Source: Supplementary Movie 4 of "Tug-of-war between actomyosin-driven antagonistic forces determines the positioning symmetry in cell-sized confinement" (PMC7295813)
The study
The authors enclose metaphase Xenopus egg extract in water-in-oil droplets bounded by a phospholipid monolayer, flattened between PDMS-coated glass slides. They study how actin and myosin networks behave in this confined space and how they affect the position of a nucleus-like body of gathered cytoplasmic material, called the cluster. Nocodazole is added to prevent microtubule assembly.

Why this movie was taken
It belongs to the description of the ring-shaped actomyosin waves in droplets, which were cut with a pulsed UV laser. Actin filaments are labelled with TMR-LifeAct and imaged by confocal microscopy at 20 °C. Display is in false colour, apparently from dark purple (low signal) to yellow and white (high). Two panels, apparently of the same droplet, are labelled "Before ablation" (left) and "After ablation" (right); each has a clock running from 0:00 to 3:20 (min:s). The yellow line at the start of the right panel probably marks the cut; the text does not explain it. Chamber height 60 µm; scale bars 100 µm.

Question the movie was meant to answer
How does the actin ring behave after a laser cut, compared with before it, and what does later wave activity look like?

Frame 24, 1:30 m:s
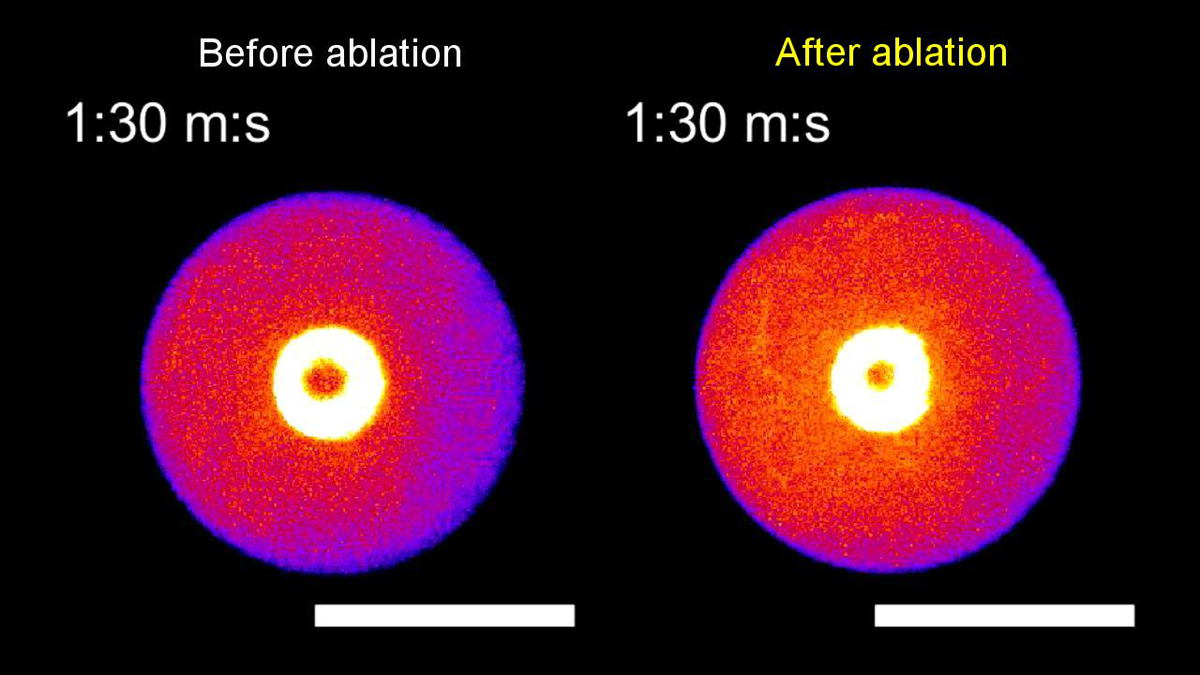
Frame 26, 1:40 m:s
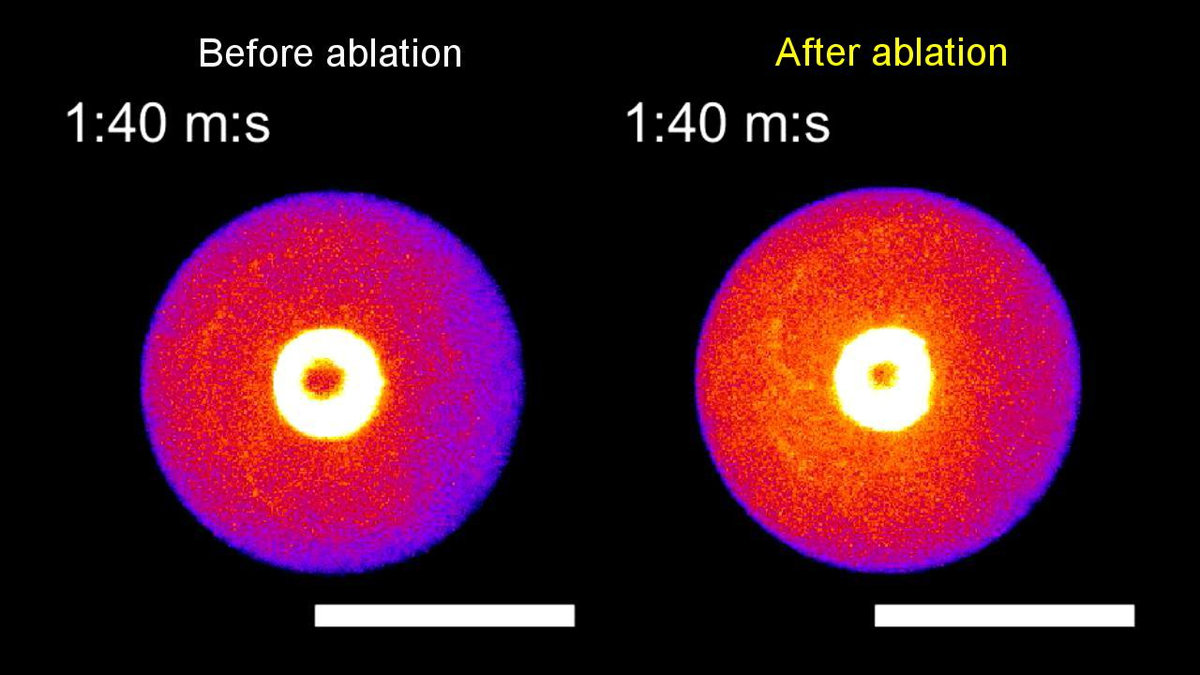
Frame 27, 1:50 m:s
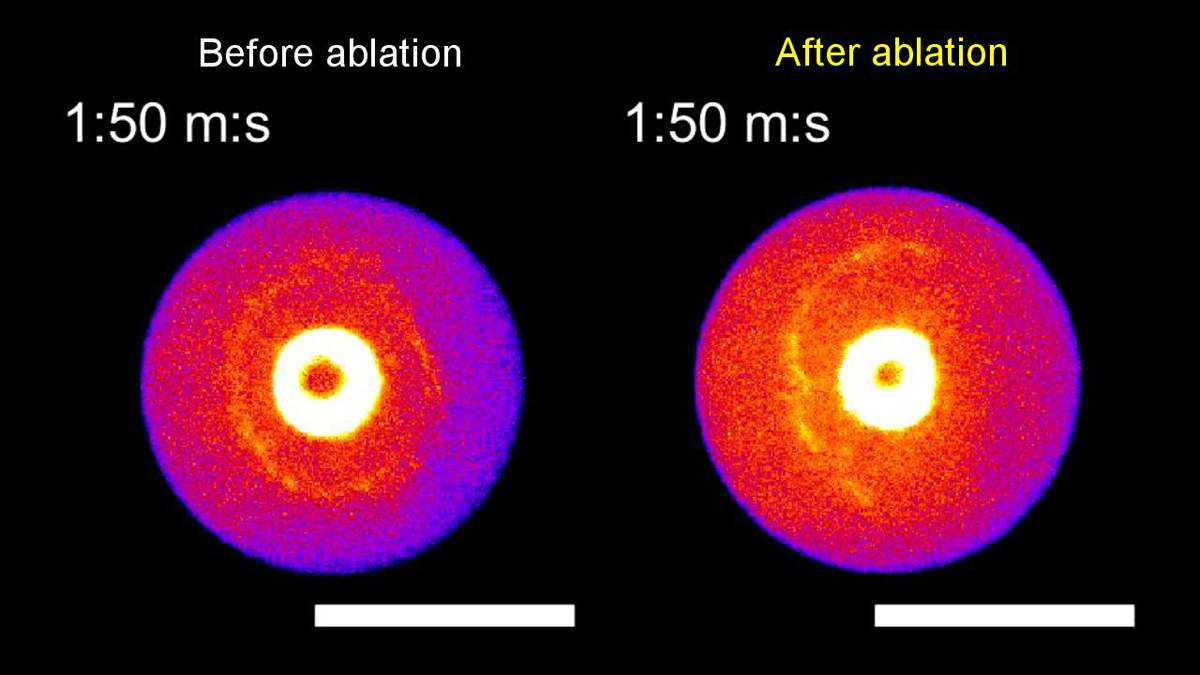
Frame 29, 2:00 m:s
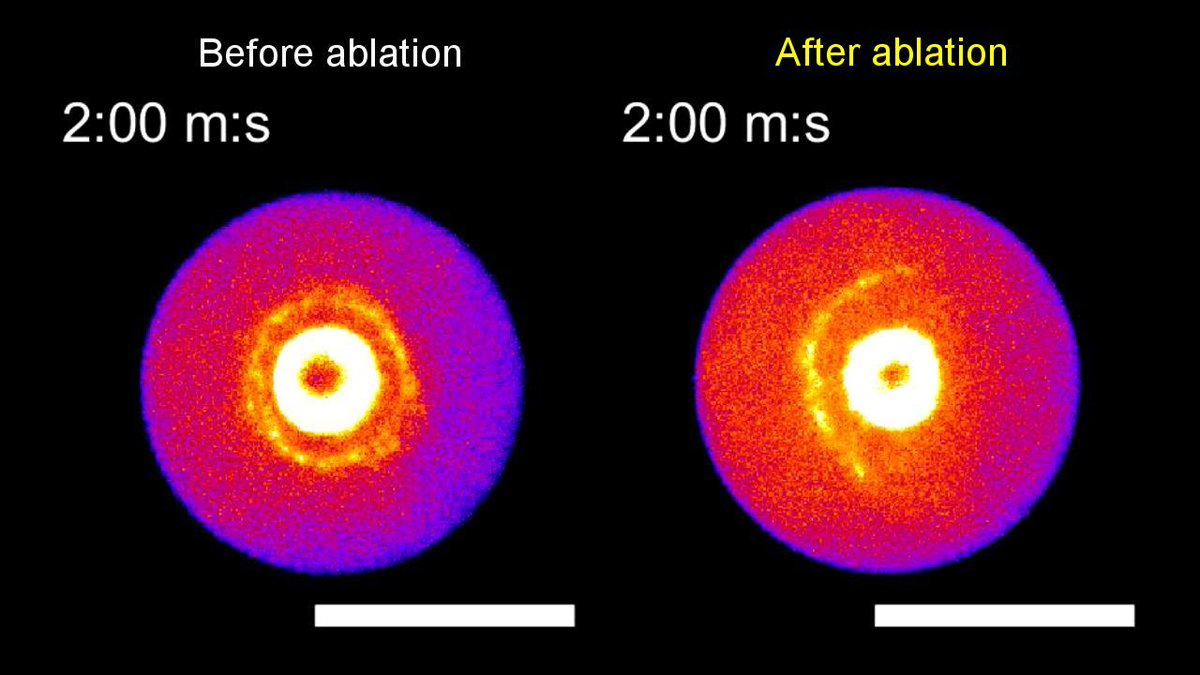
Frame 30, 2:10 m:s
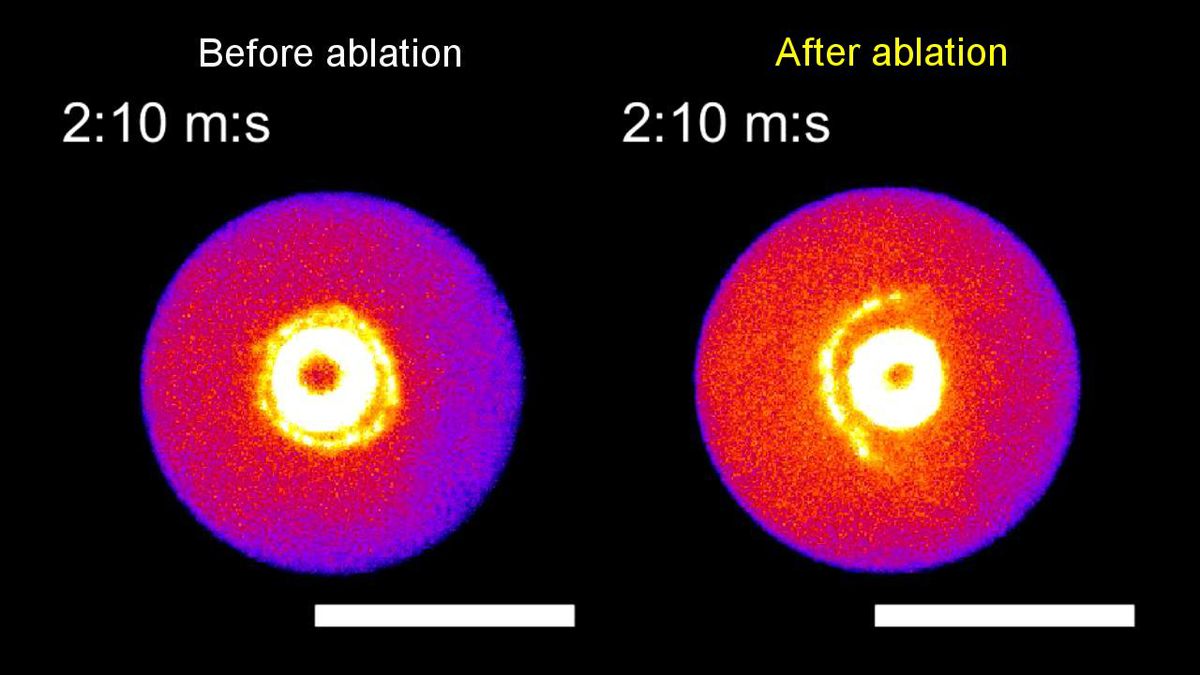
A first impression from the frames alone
The next wave remembers the cut, and its missing sector is wider than the original gap. The severed first ring has an opening of about 50–70°. One cycle later the new ring covers only about half the circumference, so the missing sector is larger, although diffuse LifeAct signal is present there. The uncut record forms a nearly complete ring despite the same dim side, so the dim side alone is not sufficient. Turnover might be expected to erase a mechanical cut within one cycle. Inference: the lesion may spread because the flanks retract and leave network unable to percolate. Myosin or nucleators may instead have been swept away with the first ring, or the laser may have inactivated proteins. Diffuse probe signal need not mean connected filaments.

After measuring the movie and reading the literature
A cut actin ring's successor forms half-open
In both of two frog-egg-extract droplets whose contracting actin ring was cut with a UV laser, the next ring, about two minutes later, was largely missing on the cut side; whether this is broad laser damage or a lasting memory of the broken ring was not tested.

The tests that would name a cause (sham exposure, a cut between waves, a myosin label, several later waves) are not in these movies. What follows establishes a pattern in two droplets, not its mechanism.

Rings of actin and myosin form near the droplet edge about every two minutes and contract onto a central cluster. The authors cut one ring to show that it is under tension. Here the question is what the next ring does.

In 2 of 2 cut droplets, the next ring was largely missing on the cut side (one wave each). In Movie 4 its signal there was 1.3-1.8 units at 110-130 s, the same as wave-free frames (1.7). In Movie 5 it was 1.4-2.3 against 1.5. In 3 of 3 uncut waves of the same droplets, that side had signal. The side is equally dim before the cut, so dimness is not enough.

That the gap is wider than the cut is clear in only 1 of 2. In Movie 4 it went from 52-64 degrees to 216, 176, 164 and 144 degrees. In Movie 5 the readings scatter: 98 degrees for the cut ring, mostly 160-170 but sometimes 104 for the next. The score also reported false or partial gaps in the uncut Movie 4 ring, 106 degrees at 110 s and 92 at 130 s; the second arises because the ring had contracted past the measuring limit.

The narrowing gap speaks against the first reader's idea that retracting flanks widen it during that wave. Late fragments at 140-160 s show that part of the sector may be delayed.

Diffuse actin signal is present on the cut side. In Movie 4 it is at or above the uncut ratio; in Movie 5 it stays below its pre-cut level, with bleaching on both sides. LifeAct cannot show connection or myosin. The half-ring pushed the cluster about 8 um toward the gap in Movie 4, but not clearly in Movie 5.

I favour broad temporary laser damage (about 50%): laser-on frames show light spread over tens of micrometres. That light is not dose, and it also fell on regions that still made waves. Mechanical or material memory remains at about 30%. Spontaneous partial arcs occur in uncut Movie 2, but both gaps here face the cut.

The nearest paper is the source: it describes only the immediate opening, and Supplementary Fig. 5 stops at 10-15 s. Left as new is the missing sector in the successor ring, in two droplets.

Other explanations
1. Mechanical or material memory (the opened ring carried connected network or myosin away): about 30%. For: the ring opens and contracts along its arcs (paper). Against: diffuse actin is present; myosin and connectivity unseen.

2. Spread by retraction of the second ring's own ends: about 5%. Against: in Movie 4 the gap narrows from 216 to 144 deg over 110-140 s. Retraction before the arc is detectable is not excluded.

3. Delay rather than loss: about 10%, may overlap the others. For: flank fragments at 140-160 s, amplitude 5.0 at 150 s. Against: null signal at 110-130 s. Movie 4 ends at 200 s.

4. Spontaneous partial waves or display artefact: about 5%. For: Movie 2, uncut, shows one-sided arcs by eye in frames 341 and 421, and an automatic score gave gaps of 150 deg or more in 7 of 23 waves; but that score also gave 174-200 deg for frames 21 and 41, where much more of the ring is seen by eye. Against: 3 of 3 uncut waves in the cut droplets have cut-side signal, and 2 of 2 post-cut gaps face the cut.

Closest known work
PMC7295813 (opened; source, nearest): same droplets and cuts. Same: opening of the cut ring, and minutes-long recovery of cut radial bridges. Different: the wave after the cut is not described. What is left as new: the successor ring lacks the cut side (2 of 2 droplets).
PMC13639344 (opened, passages): later review; waves become asymmetric when the cluster is off-centre in small droplets; no hit for ablation or laser. Partial waves of another cause.
PMC7173961 (opened, passages): contracting extract droplets; no passage on ablation or waves found.
PMC5673306 (abstract only): laser microsurgery of dividing cells.
Phys. Rev. Res. 5, 013208 (2023) was not found in PMC and not read, so it could hold a related result.

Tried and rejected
Plain difference threshold: gave the visible uncut ring only 30 deg cover at 0 s and 0 at 110 s; replaced by the band-passed score of a check, but kept for the uncut ring at 130 s, which has moved inside that score's limit. Automatic gaps in Movie 2: 7 of 23 at 150 deg or more, not trusted because frames 21 and 41 score 174-200 deg. Cluster centroid: merges with the arc; the dark hole was used. Movie 5 cluster: moves only about 2.8 um toward the gap (1.4 to 4.2 um, 280-330 s) and lies within its pre-cut range of 3-5 um, so the cluster push is clear in 1 of 2. Movie 5 ratio: the later rise to 0.85 is mostly left-side dimming (136 to 119); right-side signal stays below its pre-cut 112, so 'recovery' is not shown there. Literature searches gave no match.

